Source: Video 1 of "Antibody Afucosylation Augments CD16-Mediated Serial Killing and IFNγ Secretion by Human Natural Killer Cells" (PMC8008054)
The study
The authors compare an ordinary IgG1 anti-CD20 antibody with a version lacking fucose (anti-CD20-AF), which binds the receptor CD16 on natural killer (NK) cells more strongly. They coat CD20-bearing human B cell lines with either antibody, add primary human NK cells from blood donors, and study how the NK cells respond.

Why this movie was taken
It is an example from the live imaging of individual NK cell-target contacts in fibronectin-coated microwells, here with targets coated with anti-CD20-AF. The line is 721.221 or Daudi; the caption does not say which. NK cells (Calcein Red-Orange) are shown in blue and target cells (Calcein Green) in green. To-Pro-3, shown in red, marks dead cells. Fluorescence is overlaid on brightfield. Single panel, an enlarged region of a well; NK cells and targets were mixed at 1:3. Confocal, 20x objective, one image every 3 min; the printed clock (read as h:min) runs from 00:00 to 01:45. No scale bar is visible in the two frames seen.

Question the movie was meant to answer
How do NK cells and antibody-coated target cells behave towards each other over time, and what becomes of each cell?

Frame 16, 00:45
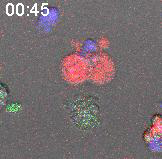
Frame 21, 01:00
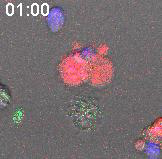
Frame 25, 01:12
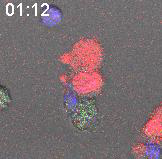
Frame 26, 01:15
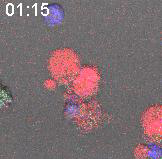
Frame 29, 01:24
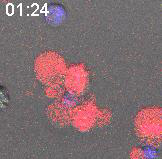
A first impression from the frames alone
The NK cell recoils to one spot on a corpse that should carry antibody all over. Seen: the NK cell stretches along one lobe and past its edge (00:48, 01:03), yet returns to the cleft (00:51, 01:06). It is again in this corpse's cleft at 01:45. Established: CD20 and its antibody can redistribute into a cap, and synapses concentrate receptors. Inference: if Fc–CD16 bonds formed equally anywhere on the corpse, the cell should be able to slide and re-anchor. Return to one point suggests a local anchor: a capped CD20–antibody patch, the old synapse, a membrane tether, an NK process inside the corpse, or sticky nucleic acid. The notes attribute the hold to antibody–CD16 bonds in general and do not explain why it is local.

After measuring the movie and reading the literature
Killer cell stays leashed to its first victim
In one killer cell, stretches away from its dead target shorten again while the cell body stays in place, which fits a known "attached but trying to leave" phase; the movie does not show a special sticky spot on the corpse.

What would settle the cause of this hold, labelled antibody, CD16 and membrane in 3D, is absent from the movie, so only behaviour can be judged, and in one cell.

The NK cell in Video 1 kills its first target by about 00:18 and does not leave. The corpse swells into a bright core and a dimmer bleb, and the NK cell rests where they meet. The first reader saw it stretch along one lobe and return, and asked why it should return to one place if antibody coats the corpse.

The stretching is real: three episodes, at 00:33-00:36, 00:48 and, doubtfully, 01:03, each gone within one or two frames. But the body did not travel. Its right-hand end stays at x=86-95 in 14 of 15 frames from 00:24 to 01:06, and its brightest point sits 52-68 degrees from the core-bleb axis in 10 of 10 frames. The return is a protrusion shortening toward a body that stayed, so there is no re-anchoring to explain.

The contact is not a fixed point. Until 00:15 the NK cell was on the target's right, at 10-17 degrees; by 00:18 it was on top, at 81 degrees. I therefore cannot call the site the original killing synapse. At 01:06-01:15 the corpse turns about 150 degrees in 9 minutes as the NK cell moves to its second target, which suggests the link bears load. Afterwards the cell lies at 73-112 degrees in 13 of 13 frames, mostly hand-marked, on the core's flank. At 01:45 it is between two corpses, beside the old cleft.

Of five other movies opened, two show a prolonged hold on a corpse (Videos 3 and 4). One, Video 11, shows stretch and shortening, but its contact moves to the bleb and it detaches. None shows return to a fixed point.

This matches the attachment phase of PMC3945532, in which an NK cell stays attached while seeking to migrate away, on average 110 minutes in activated cells, sometimes dragging the target. The source paper plots detachment after killing and its reduction by TAPI-0, but not contact position, in Figures 2, 3 and 5. PMC6122987 shows an NK cell on a corpse to 480 minutes with TAPI-0.

A round cell touching both lobes would sit at 58-68 degrees, so the cleft may simply seat an already bound cell. Residual CD16-antibody bonds are inferred. A capped patch, tether or lodged process is untested, and the shifting contact counts against any single point. The stretching is confirmed, the one-spot recoil is not, and the behaviour is already known in kind.

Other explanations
1. Geometry seats the cell (contributing, about 0.45; not exclusive). For: a round cell of radius 5-7 px touching both lobes would sit at 58-68 deg; observed 52-68 in 10 of 10 frames. Against as sole cause: the corpse turns with the departing cell, and later contact is on the flank.
2. Discrete local anchor: antibody cap or membrane tether (about 0.12). For: same side of the corpse from frame 14 to 36 through the turn; red satellite blobs beside the NK cell and red material between it and the corpse at 01:12-01:18. Against: contact shifts at 00:15-00:18, again by about 30 deg, and from core to bleb in Video 11; no relevant label.
3. The killing synapse itself is the anchor (about 0.1). Against: in the image the contact was on the right until 00:15 and on top from 00:18. Only a roll or reshaping of the target between frames could rescue it.
4. NK process lodged in the corpse, or sticky nucleic acid (about 0.05 each). Untested.
5. A second NK cell makes the left-hand blob (about 0.1 at 01:03, less at 00:48, where it runs into the body).
6. Display or focus artefact (under 0.05): checks.

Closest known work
Nearest, opened: PMC3945532. Same: human NK cells in microwells; a phase attached to the target while seeking to migrate away; about an hour in one example; occasional dragging of targets (data not shown). Differs: HEK293T targets, no antibody, no map of the contact on a corpse. What is left as new is only a one-cell description of stretches shortening to a held body on an antibody-coated corpse that later turns.
PMC6122987 (passages read): CD16 shedding promotes detachment; with TAPI-0 an NK cell stayed on a dead target to 480 min. Duration, not site.
PMC1828617 (passages read): some NK cells stay attached to targets after lysis. No stretch or anchor in the passages read.
PMC3480409 (abstract only): NK nanotubes to susceptible targets; a possible tether, not shown here.
Searches for CD20 capping in NK killing returned no direct study.

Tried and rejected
First automatic NK mask caught stray cells and failed at frame 29; dropped. Frame 13 of the second run picked another cell. Later NK positions were hand-marked because NK signal is weak over red. In Video 3 frame 19 had no NK signal and frames 37-45 merged two corpses; excluded. The Mann-Whitney p value is not relied on because frames are serially dependent. An earlier statement of mine that the hold was at the original synapse was tested in a check and withdrawn.

